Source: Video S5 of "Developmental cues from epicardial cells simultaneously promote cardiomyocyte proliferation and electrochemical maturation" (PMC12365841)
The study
The authors grow cardiomyocytes made from human induced pluripotent stem cells, alone or with epicardial or epicardial-derived cells, in 2D and in 3D engineered heart tissues (cells cast in fibrin gel), and test how cell composition affects cardiomyocyte proliferation and maturation.

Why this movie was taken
It is one of five movies, one per tissue condition, recording calcium transients in engineered heart tissues after about 29-30 days of culture. This one should be the CM(+SB) control: cardiomyocytes with no added epicardial cells, kept in the TGF-β inhibitor SB431542. Single panel; the red signal is taken to be a calcium-sensitive dye, brighter when calcium rises. The 2D recordings were paced; pacing and frame interval for this movie are not given in the text available. Scale bar 200 µm.

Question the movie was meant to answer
Does calcium signal change over time in this tissue, and if so, how strongly, how fast and where?

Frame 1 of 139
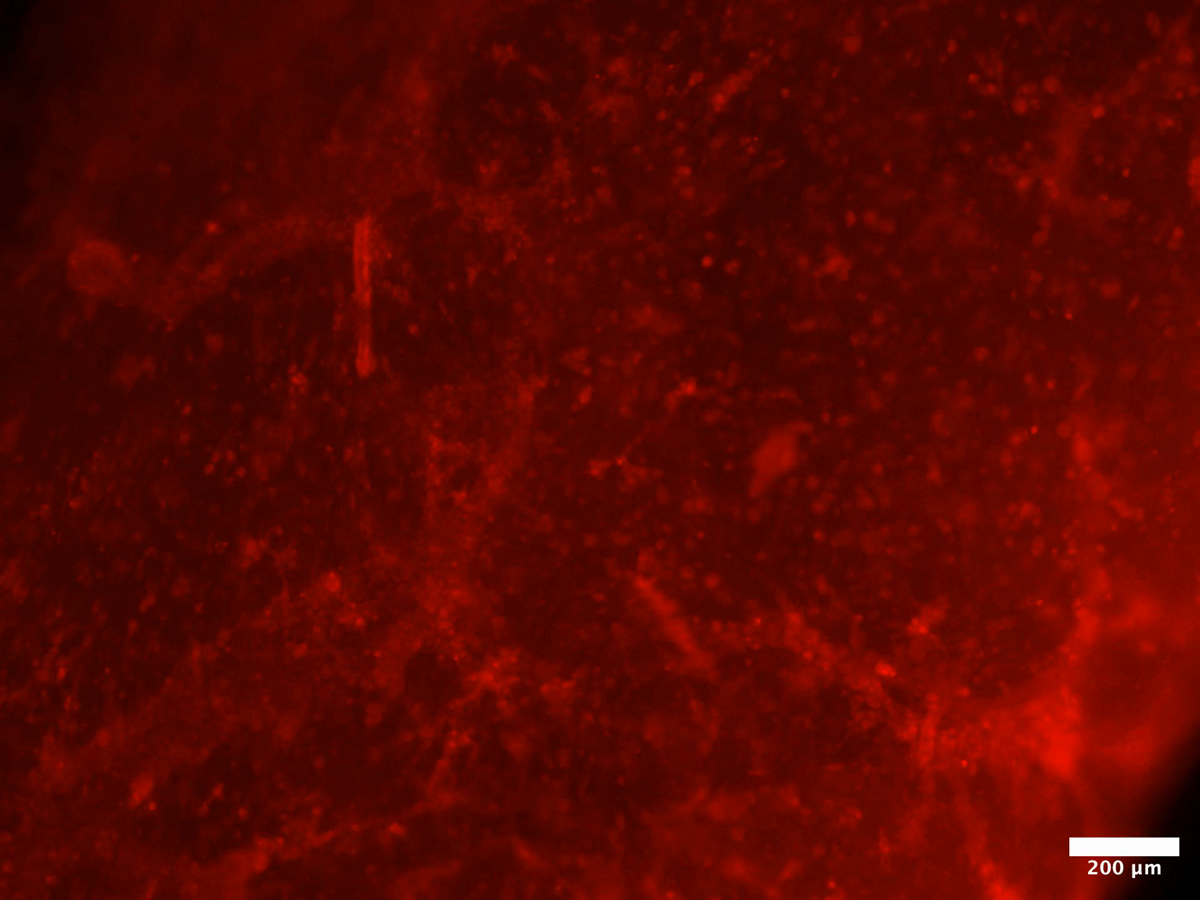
This engineered heart tissue is a month-old block of human iPSC-derived cardiomyocytes cast in fibrin, which the cells normally remodel and pull on as they beat. In working cardiomyocytes, an action potential opens L-type calcium channels, the entering calcium triggers ryanodine receptors to release more from the sarcoplasmic reticulum, and the cytosolic rise drives the myofilaments. SERCA and the sodium-calcium exchanger then clear it. Gap junctions spread excitation, so a well-coupled tissue should flash almost as one, while poor coupling would leave separate islands or slow waves. The movie tests which of these this tissue does. If it is the CM(+SB) control, no epicardial cells were added and TGF-β signalling is inhibited, which should limit stromal activation.

At this moment the calcium dye is dim across most of the tissue, which probably means resting calcium, though one frame cannot separate rest from a weak transient. Small rounded cells or clusters lie scattered through the matrix, joined in places by brighter strands, rather than forming an evident field of aligned muscle. The strongest signal sits in a dense band near one tissue margin; thicker tissue, greater dye uptake or dying, calcium-loaded cells could explain it as well as activity.

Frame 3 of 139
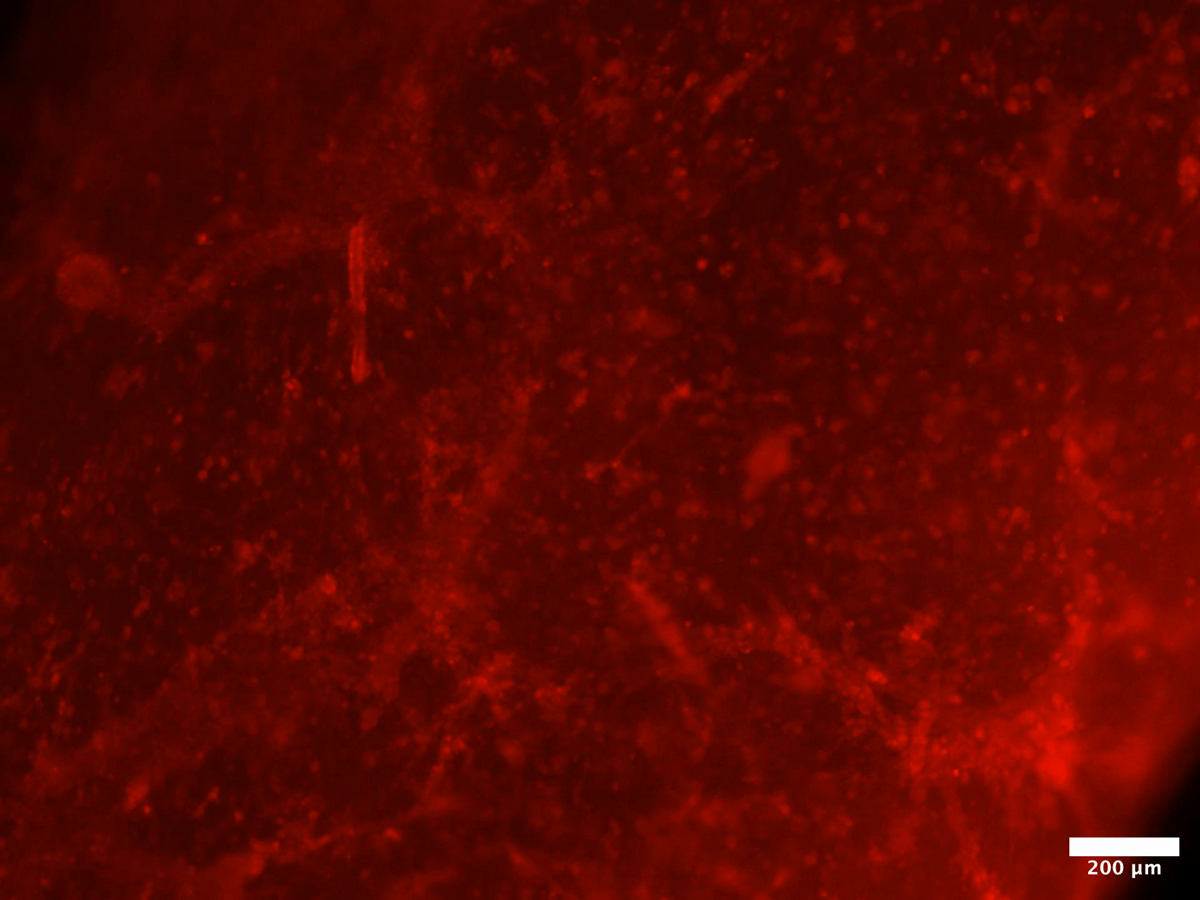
The tissue is deforming, so at least part of this construct is probably mechanically active. Between frames, embedded cells and clusters shift the same general way but by unequal amounts: the round cluster near the upper-left margin moves roughly 30 µm, cells in and beside the bright band about 20 µm, and many cells in the middle about 10 µm. Rigid drift of the dish would carry everything equally, so strain within the gel is more likely, either shortening as myosin pulls on actin or elastic recoil as calcium leaves troponin C. Without a full cycle, I cannot tell which, and tilt or passive rocking remains possible.

The calcium dye shows no clear transient alongside this movement. Signal dips by about 5% across the tissue and then largely recovers, too small a change to separate from flicker, and some clusters sharpen as they move through focus. In cardiomyocytes, force lags calcium, so the deformation could follow a rise that came before recording began. The bright marginal band stays bright, so its signal still looks like a standing difference rather than a beat.

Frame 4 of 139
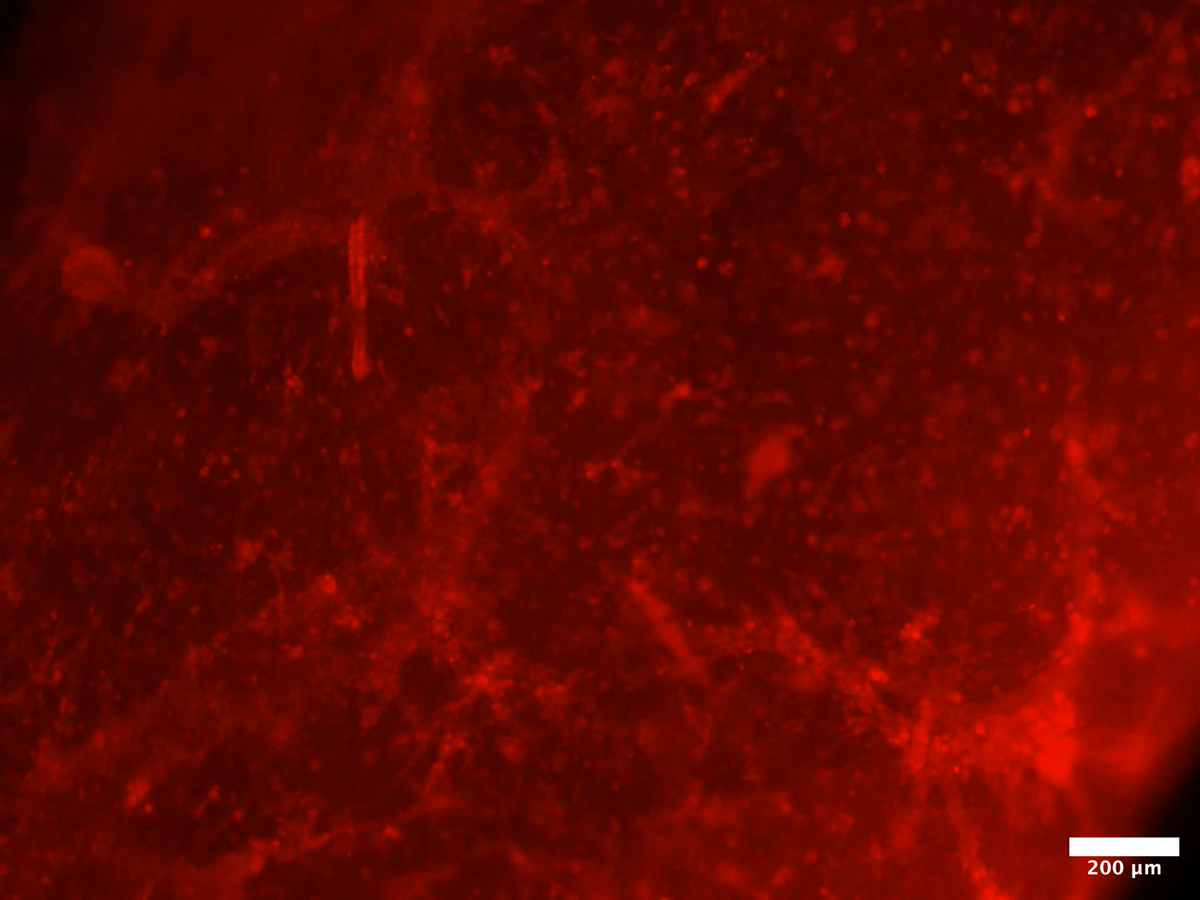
The cardiomyocytes are probably starting a calcium rise, and the tissue margin is starting to pull. Dye signal increases over the whole tissue in one step, by about 10% in the dense marginal band, about 7% in the dimmer interior and about 15% around the round cluster near the opposite margin. The band's cells shift only about 5 µm, so movement through focus explains little of it. If this is a transient, L-type channel entry and ryanodine-receptor release are loading the cytosol faster than SERCA clears it. No wavefront is visible, as expected if cells fire nearly together at this sampling. A lamp fluctuation would also brighten everything at once, though it should not brighten regions by unequal fractions, so a sustained rise is needed to decide.

The round cluster now reverses, going back about 16 µm along the path it had just travelled, while most central cells scarcely shift. The earlier movement was therefore probably the end of a recoil, and this one the start of shortening, with the upper-left margin moving before the centre. My reading of the marginal band as only a standing difference is now less secure.

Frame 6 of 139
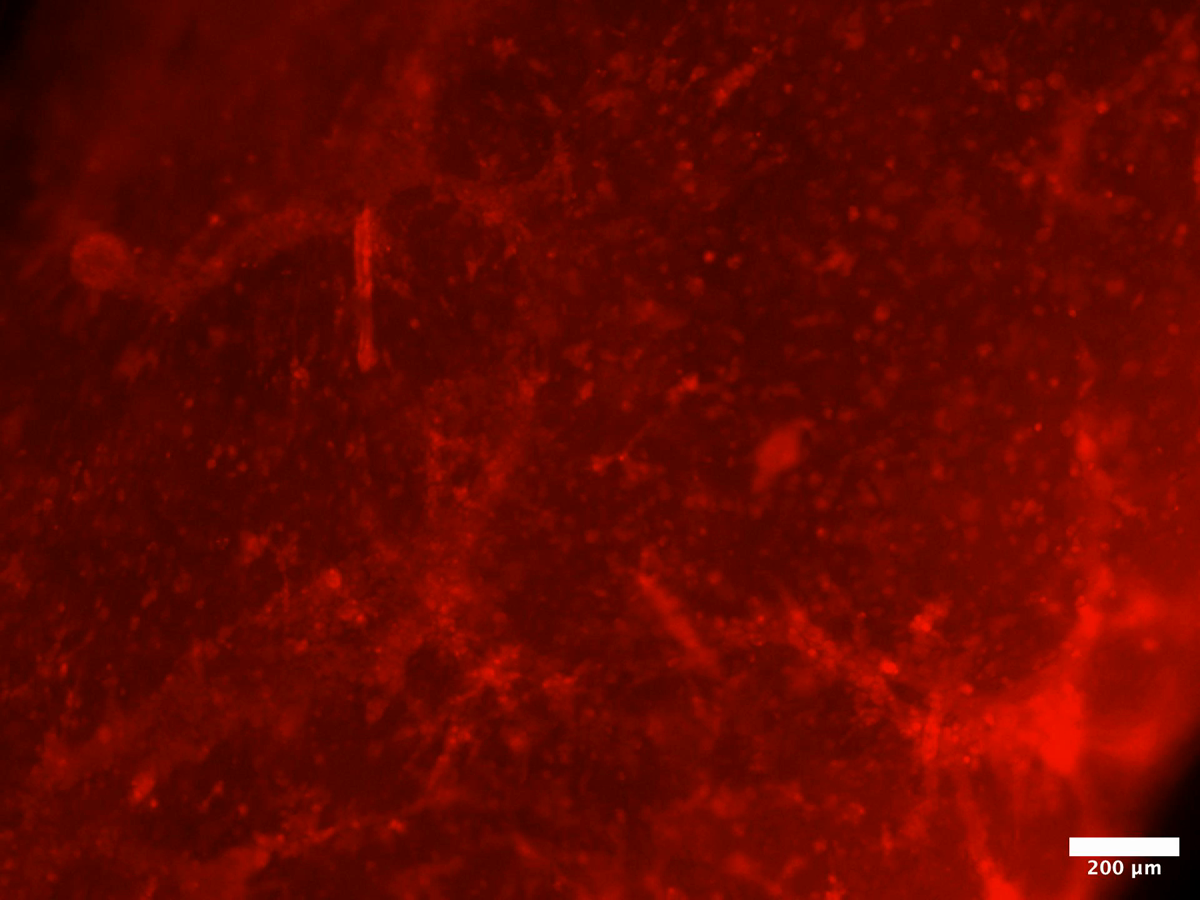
The tissue is contracting further while calcium sits at the top of its rise, and most of the central cells I described as scarcely shifting now travel too. The round cluster moves roughly 29 µm, cells in the middle about 15-20 µm, those in and beside the dense band about 25 µm, and those in the lower left only about 12 µm. All head up and to the right, more upward on the left and more rightward on the right. Drift and slight rotation could supply part of this, but the unequal travel suggests added strain from shortening cardiomyocytes.

The calcium rise begun in the last step continues, so a tissue-wide transient looks more likely. The band climbs a little more and has just begun to slip back, while the interior and the area around the round cluster gain a few percent and level off. Calcium is therefore flattening out while displacement is still growing, the order expected if troponin C and the cross-bridges respond after the cytosol fills. Some of the extra brightness may still come from dye-rich tissue compacting or shifting in focus, as the band's cells blur.

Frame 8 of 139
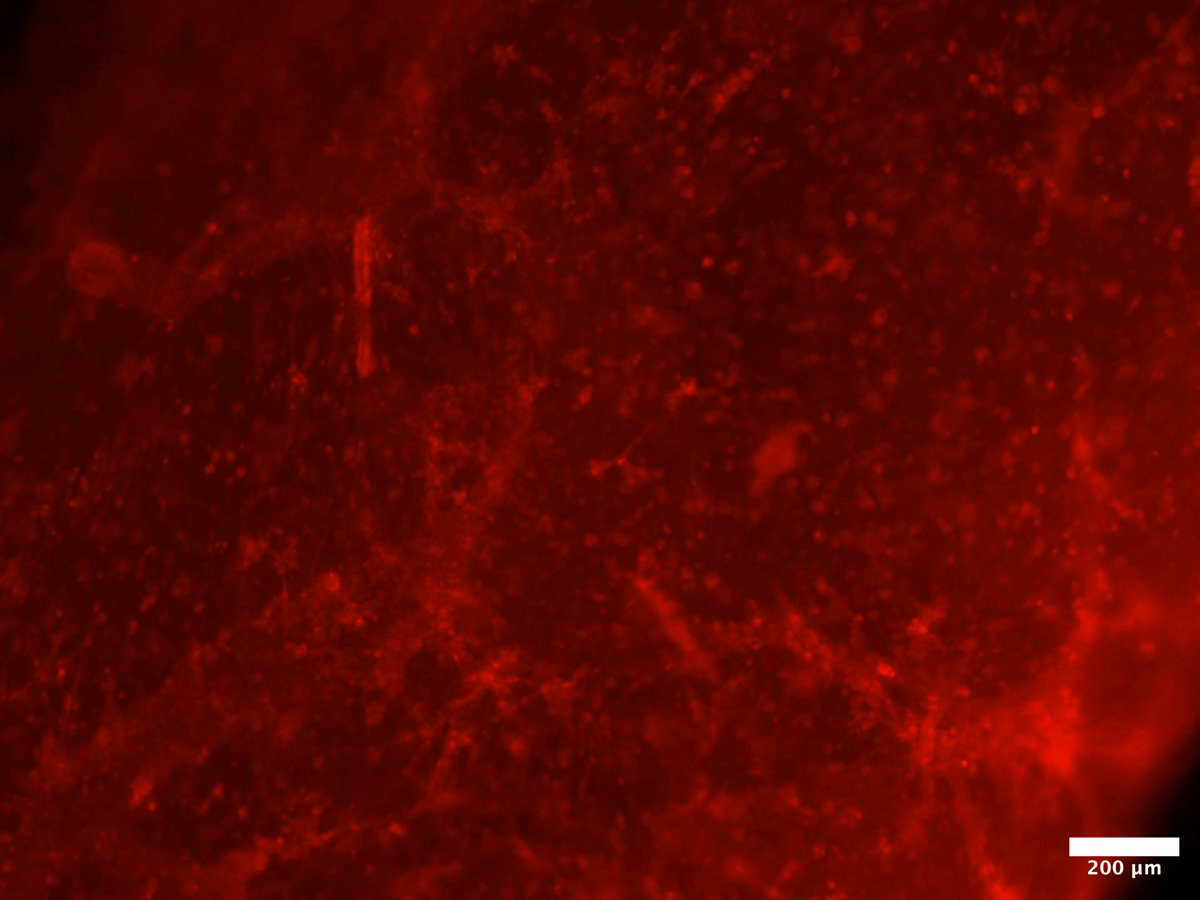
The tissue now looks like cardiomyocytes coming off a calcium transient and starting to relax. The calcium dye falls first: the dense marginal band dims by about 7% in a step in which its cells and the round cluster move only 2-3 µm, so movement or focus cannot explain it. The band then dims further as the tissue moves back, partly reversing its earlier displacement, by about 15 µm at the round cluster and 5-10 µm in the centre and beside the band. That order fits SERCA and the sodium-calcium exchanger clearing calcium, then calcium leaving troponin C and the stretched fibrin recoiling.

The whole tissue dims together. Over the two steps the band loses about 12% of its signal, the interior about 8%, and the area around the round cluster about 16%, so the dim upper-left margin takes part at least as strongly as the band relative to its own brightness. Lamp fluctuation could still cause a shared dip, and passive rocking could reverse the motion; a second rise followed by the same movement would argue for beating. The band stays brightest, so much of its signal is still a standing difference.

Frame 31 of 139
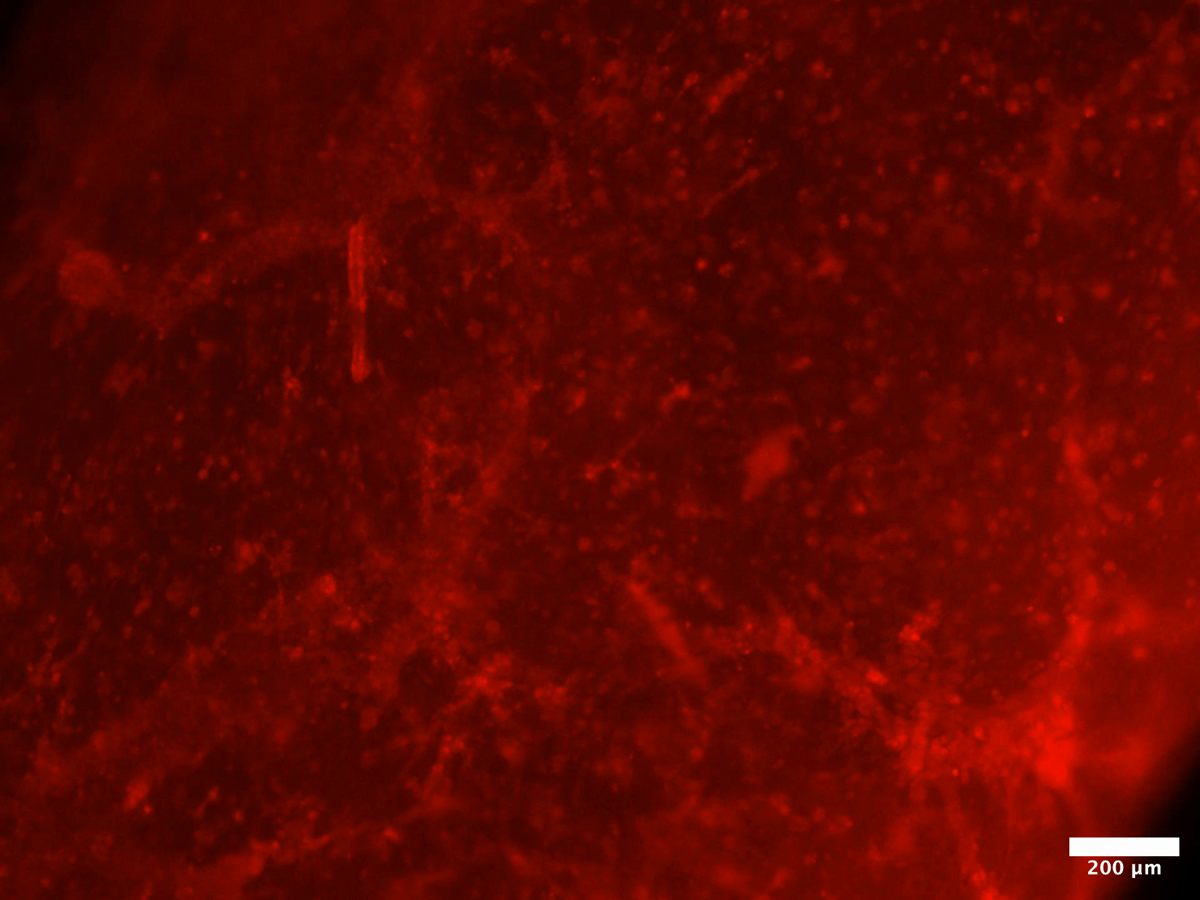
The cardiomyocytes are beating rhythmically, with calcium leading contraction: the rise I was waiting for comes three more times, each followed by the same movement. Calcium dye climbs over about three frames and peaks; displacement peaks about a frame later, when calcium is already falling and the tissue is still pulled in. Calcium then takes about four frames to reach its low, by which time the tissue has almost recoiled, and now it is rising again. That lag fits excitation-contraction coupling and makes lamp flicker or passive rocking unlikely. The slower fall fits clearance by SERCA and the exchanger.

From low to peak the signal gains about 25% in the band, 37% around the round cluster and 16% in the interior. The round cluster travels roughly 45 µm per beat, cells in and beside the band about 30-35 µm, and central cells about 20-25 µm. The tissue at these two margins, upper left and band, compacts by roughly 5-10% in area while the middle is stretched by 1-3%. Calcium rises most, relative to its own level, where the tissue shortens, so the margins probably do most of the pulling. No wavefront is resolved; shared pacing or coupling could each give that. The study's other four tissues, recorded the same way, keep the same seven-frame interval, so an external pacer is likely.

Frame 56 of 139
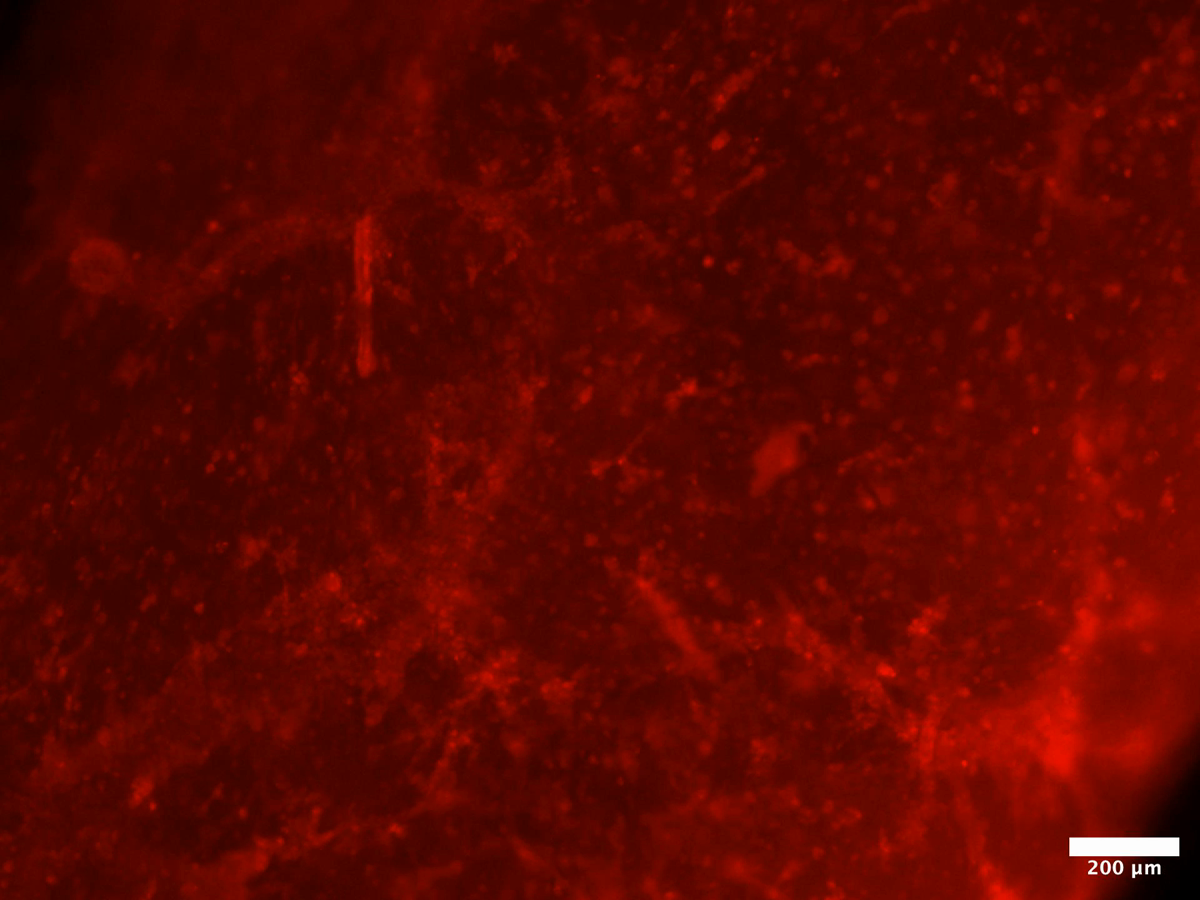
The cardiomyocytes keep beating with much the same calcium and movement cycle, so the sarcoplasmic reticulum is probably refilling between beats without evident fatigue. In the latest beat, the marginal band's calcium signal climbs from its low over two to three frames. Displacement peaks about a frame after it, and both are now falling. The whole cycle takes about seven frames, and the round cluster still travels roughly 45 µm. Early-rise calcium and position match frame 31 three such cycles later, consistent with a steady, probably paced rhythm.

The upper-left margin again moves before the centre and the band, by a little over half a frame, although calcium rises in all three within a fraction of a frame. Local shortening there may take up slack before it pulls on the rest. The band gains most signal in absolute terms but starts bright; for its own level, the dim upper-left margin gains more. In the interior, a weak diffuse glow rises while few individual cells flash distinctly; many may be passively carried by contracting tissue, perhaps out of focus. At so few frames per beat, a fast wave could go unseen, so coupling cannot be inferred from the missing wavefront.

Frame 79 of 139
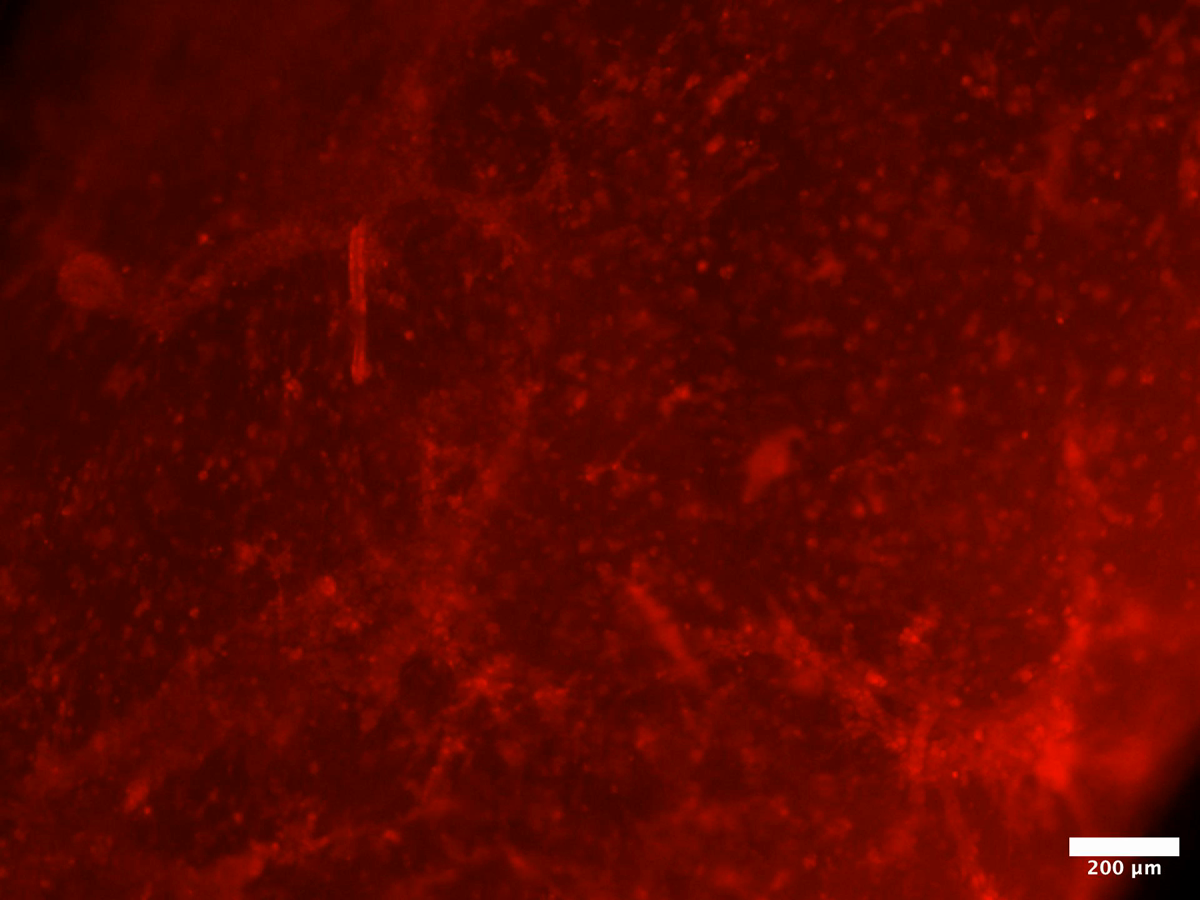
The cardiomyocytes are still beating in much the same way, with no clear loss of calcium signal, amplitude or rhythm. Calcium in the marginal band climbs to a peak over two to three frames and falls to its low about four frames later. The cycle remains close to seven frames, and the round cluster still travels roughly 40-45 µm. Release and reuptake by the sarcoplasmic reticulum therefore probably stay balanced from beat to beat.

This beat separates calcium from movement more clearly than the last. The band dims while the tissue is still near full displacement, then brightens again while the round cluster sits near its relaxed position. Compaction or focus therefore cannot explain the main signal change, which instead fits calcium switching the myofilaments on, with force decaying after calcium falls. The interior still brightens only weakly and diffusely, so which cells there are active remains unresolved. The cells keep their arrangement, showing that the strain is reversible.

